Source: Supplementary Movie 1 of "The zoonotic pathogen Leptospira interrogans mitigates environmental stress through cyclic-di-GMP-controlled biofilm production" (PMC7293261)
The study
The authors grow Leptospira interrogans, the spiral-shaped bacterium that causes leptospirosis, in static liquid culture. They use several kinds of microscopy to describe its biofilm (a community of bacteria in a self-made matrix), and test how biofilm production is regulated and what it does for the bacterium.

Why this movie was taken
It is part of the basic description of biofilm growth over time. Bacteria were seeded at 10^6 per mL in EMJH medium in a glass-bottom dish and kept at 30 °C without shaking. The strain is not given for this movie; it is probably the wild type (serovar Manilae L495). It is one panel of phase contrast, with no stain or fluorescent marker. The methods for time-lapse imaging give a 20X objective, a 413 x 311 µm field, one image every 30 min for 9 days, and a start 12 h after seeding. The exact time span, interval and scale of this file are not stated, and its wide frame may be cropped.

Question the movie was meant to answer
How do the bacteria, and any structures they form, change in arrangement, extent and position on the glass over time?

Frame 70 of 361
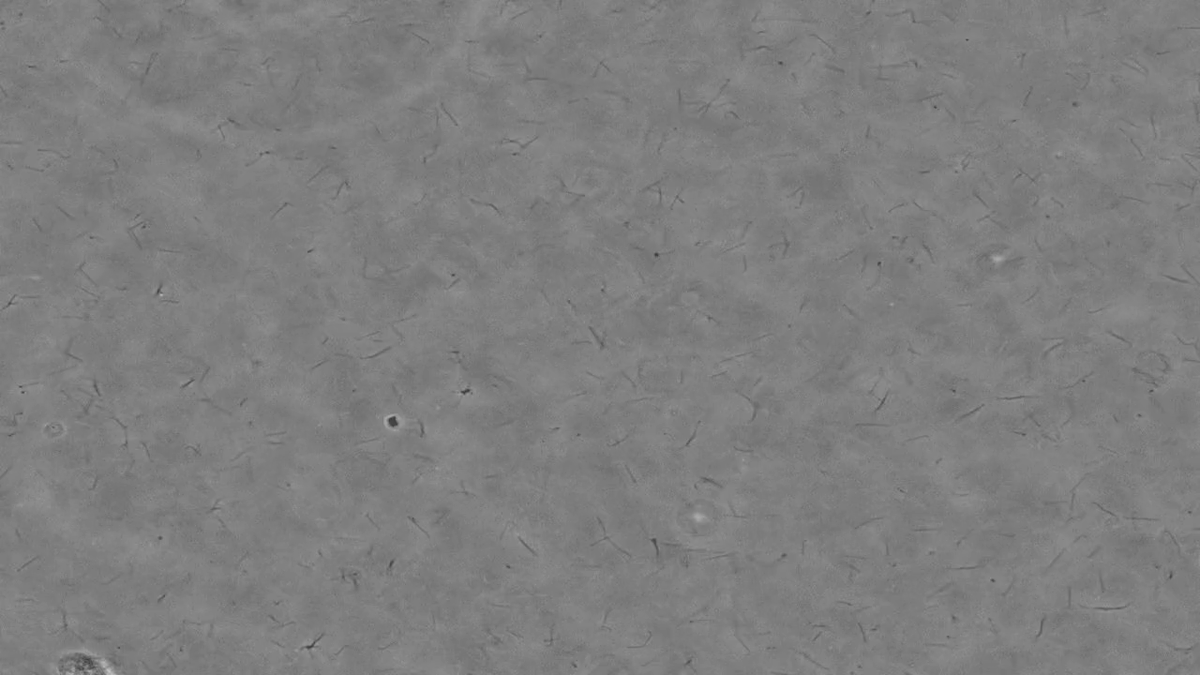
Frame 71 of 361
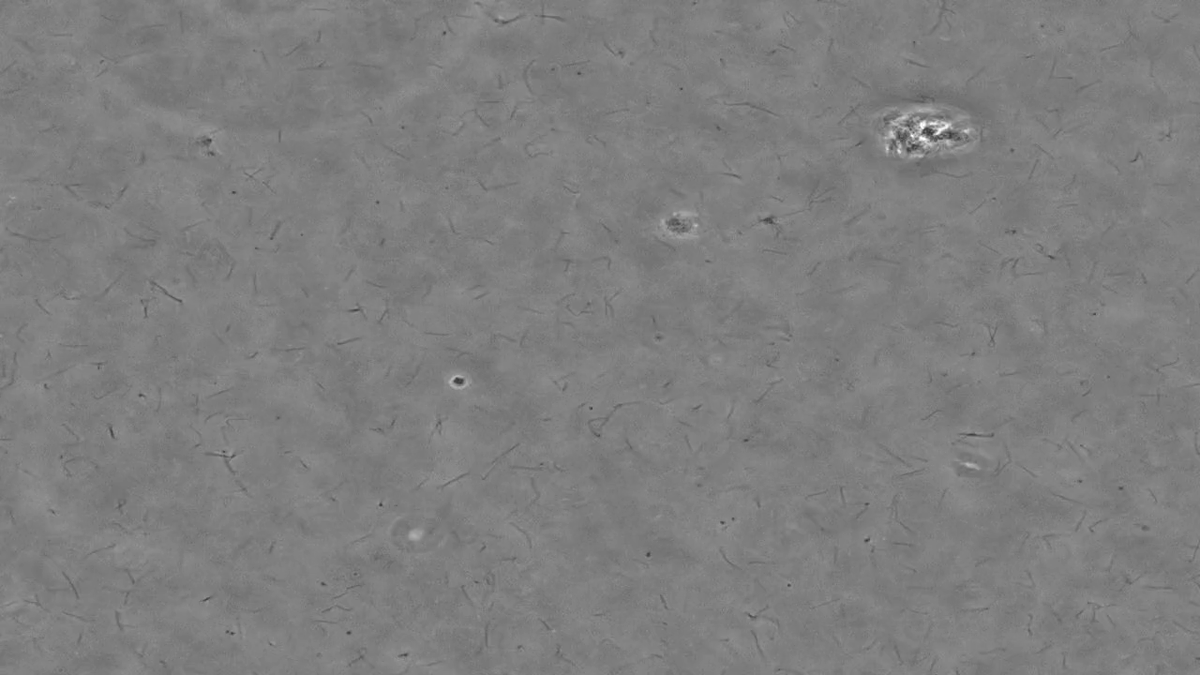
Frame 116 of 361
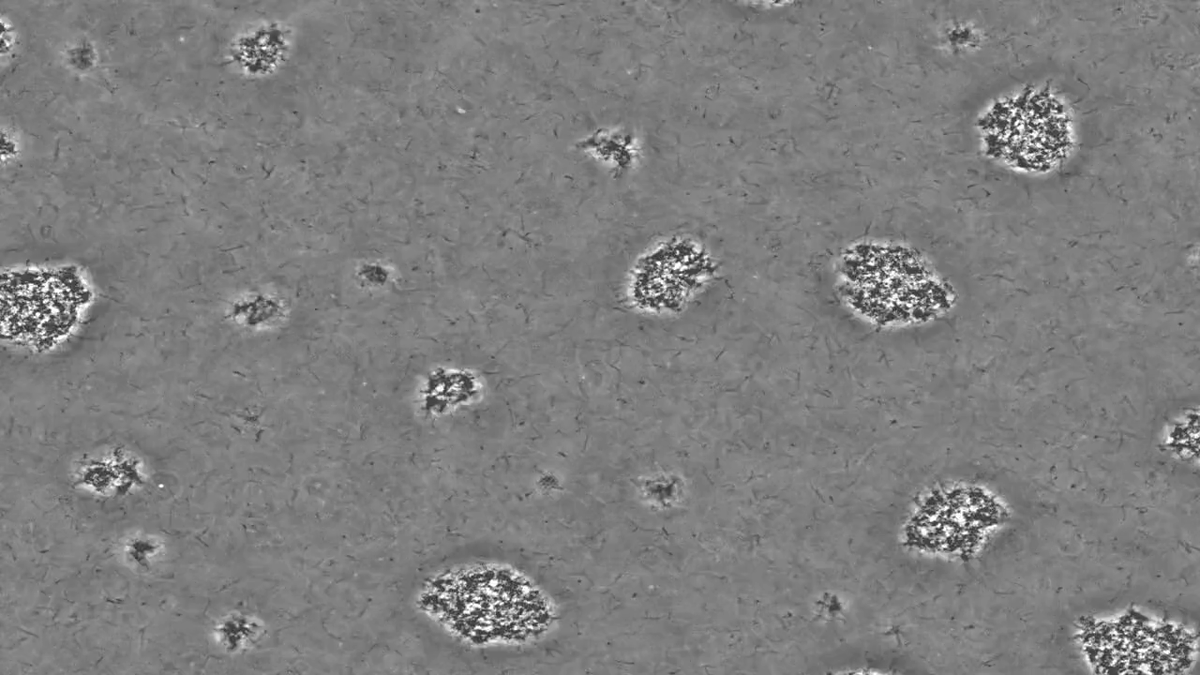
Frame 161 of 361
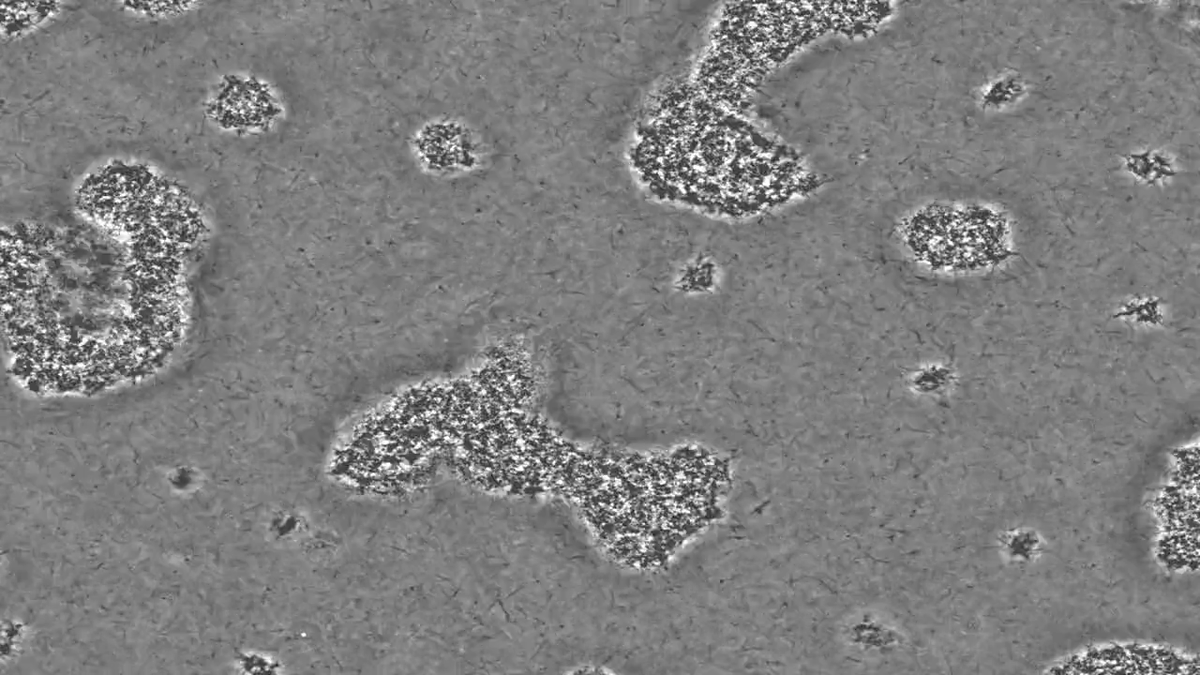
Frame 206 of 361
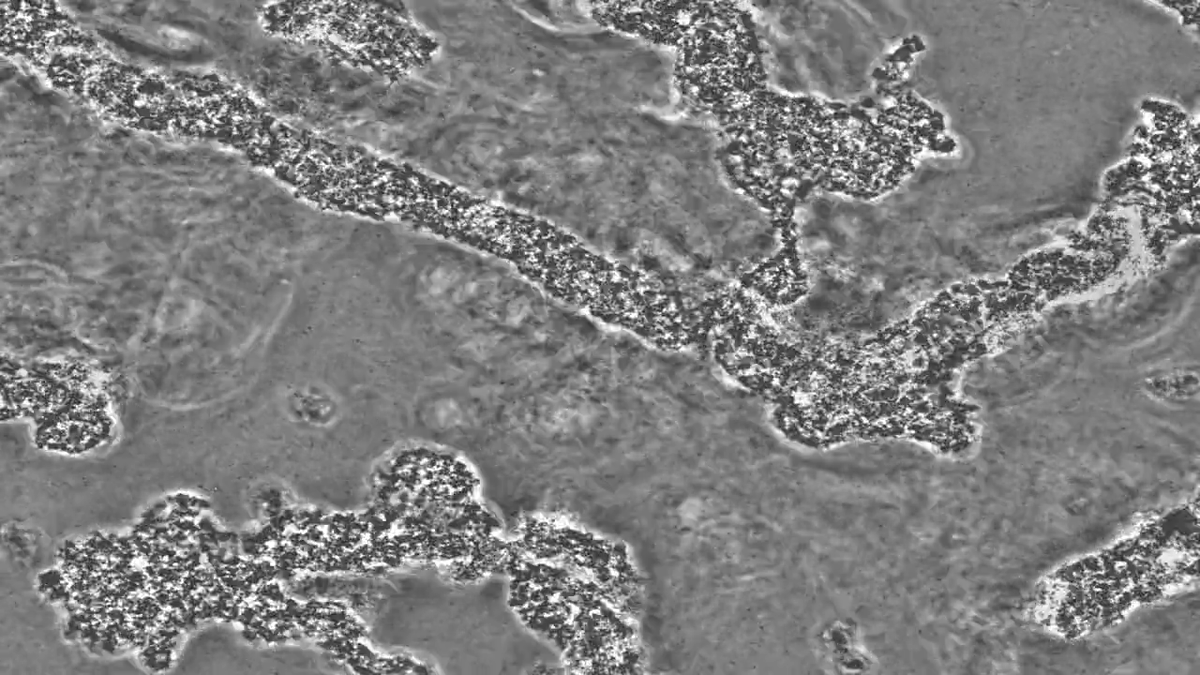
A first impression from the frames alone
Aggregates seem to lose the ability to round up after joining, like a change from liquid-like to gel-like behaviour. Seen: up to 155 most large bodies are round or oval, with transient dumbbells. At 161 and 165 the large bodies keep bays, necks and elongated arms, and at 175 a long irregular cord is present, while smaller bodies in the same frames stay compact and rounded. Inference: above some size, age or matrix content, relaxation becomes slower than the next collision, so shapes freeze into a network. Size alone could explain it, because large viscous drops relax more slowly, so a real change in material needs testing. Contraction or flow could also create the elongated shapes.

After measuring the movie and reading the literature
Large bacterial clumps keep reshaping, not freezing
In one film of Leptospira, the largest clumps became lobed while small clumps stayed compact, but the lobed shapes were still changing every half hour and steadied only later, so the film does not show them setting like a gel at this stage.

First, what could not be tested. A change from liquid to gel should show as slower closing of necks at matched size after frame 155. Only one necked body appears clear of the edge in frames 110 to 154, and the field edge cuts it off one frame later. The early half of the comparison does not exist in this movie.

The visible sequence is real. Aggregates wander, meet and merge; compact discs give way to lobed bodies and then a cord. Among bodies larger than about 46 micrometres across, 1 of 3 was lobed at frames 150-155, 12 of 15 at 156-162 and 9 of 10 at 163-171. Small bodies in the same windows were lobed in 5 of 70, 2 of 32 and 4 of 35, though the strictest threshold roughens many small outlines too. With three early large cases, size and age cannot be separated.

The lobed shapes were not frozen. I linked large bodies by position and area over 19 frame pairs and overlaid their outlines after rotation and shift. Median overlap was 0.66, against 0.82 for 11 late pairs and 0.86-0.93 for rotated copies of one shape. Seven pairs had nearly constant area: three became less compact and four more so. One rod about five times as long as wide was only twice as long as wide half an hour later, with 1% change in area.

Some measurements favour the first reader. Necks persisted in 6 of 9 links, and one body kept a neck through six frames while folding, without becoming a disc. A soft elastic body under stress would look like this. Several elongations came with growth in area, so unseen mergers may explain them. My links are by hand, as automatic linking failed.

I conclude that large aggregates keep reshaping while they merge, at about 0.7. What drives them is untested. The second movie and Supplementary Fig. 1d show spreading, void formation and contraction, and the authors propose crawling, so force from the cells is plausible; flow is not excluded.

Slowing comes later: whole-field overlap is 0.23 at frame 160, 0.42 at 180, 0.75 at 200 and 0.87 by 320. The authors ascribe the stop to lack of space; stiffening may contribute.

The paper already shows the sequence in Fig. 1d and 1f and, half-hourly, in Supplementary Fig. 1c, where a cord forms while small discs persist. Only the counts here are new, from one field. Gonococcal colony models already describe rounding that slows with size. The gel reading is not supported; minute-scale imaging of equal-sized aggregates of different age would test it.

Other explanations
1. Passive size effect plus frequent mergers, unchanged material. For: irregularity concentrates in large bodies; necks outlast one frame in 6 of 9 links. Against: 3 of 7 constant-area links became less compact, which passive relaxation does not do. Passive relaxation as the main cause: about 0.2.
2. Liquid-to-gel change at about 155-175. For: in bodies >14,000 px lobed cases go from 1/3 to 12/15; necks kept in 6 of 9 links; body B2 folded and never became a disc; overlap rises after 180. Against: shapes are not held (overlap 0.44-0.83), a rod shortened from AR 5.3 to 2.0 in one frame at constant area, and small bodies of the same age do not change at the standard threshold. A soft elastic or plastic body under active stress is not excluded. About 0.1 for this window; stiffening after 180 is open.
3. Flow or drift stretching bodies. For: bodies move tens of pixels or more per frame. Against: neighbours elongate in different directions. Not ruled out: the drift fit failed. About 0.1.
4. Segmentation or wrong links. For: areas and small-body solidity vary with threshold; links made by hand. Against: lobed shapes are plain by eye, AR sequences hold at three thresholds, and the overlap measure recovers rotated copies. About 0.05.

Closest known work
PMC7293261 (source, opened) is nearest: same discs, lobed bodies, cord and network, coalescence, spreading and contraction, arrest ascribed to lack of space. Left as new: only the size-by-shape count and the frame-to-frame reshaping measure, from one field.
PMC8132470 (passages read): model of gonococcal microcolonies merging and rounding, relaxation time scaling as radius squared. Same: size-dependent rounding of bacterial aggregates. Differs: pili-driven cocci, colonies of about 1,000 cells.
PMC7387529 (passages read): fusion of human cell spheroids departs from the liquid-drop model, supposedly because of matrix. Differs: mammalian tissue.
PMC8759663 (passages read): Enterobacter aggregates move and merge in soft agar, displaced without significant change in area or shape. Differs: chemotactic, mm scale.
PMC11442865 (abstract only): late Leptospira biofilm down-regulates motility genes.

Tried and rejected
Neck relaxation before against after 155: not runnable, one early necked body, censored. My earlier statement that necks vanish within a frame: rejected as a general claim, true in 3 of 9 links. My earlier statement that bodies B and C elongate without mergers: withdrawn for links with area growth (+41%, +13%); kept only for loss of compactness in 3 constant-area links. Whole-field drift fit: failed, 2-6 of about 15 bodies matched. Shape against frame in size-matched bodies, frames 100-214: 3,000-5,000 px solidity rho -0.13 (p 0.16), AR 0.11 (p 0.25); 5,000-8,000 px solidity -0.14 (p 0.10), AR 0.18 (p 0.04, in favour of the first reader, weak, four tests, includes late cord fragments). Low solidity of 8,000-14,000 px bodies after 172 (0.79) also goes the first reader's way but includes cord fragments and was not used. Size-solidity rho is positive or absent at 150-155 and negative only later, so size alone is not shown to act at all ages. No duplicated frames.

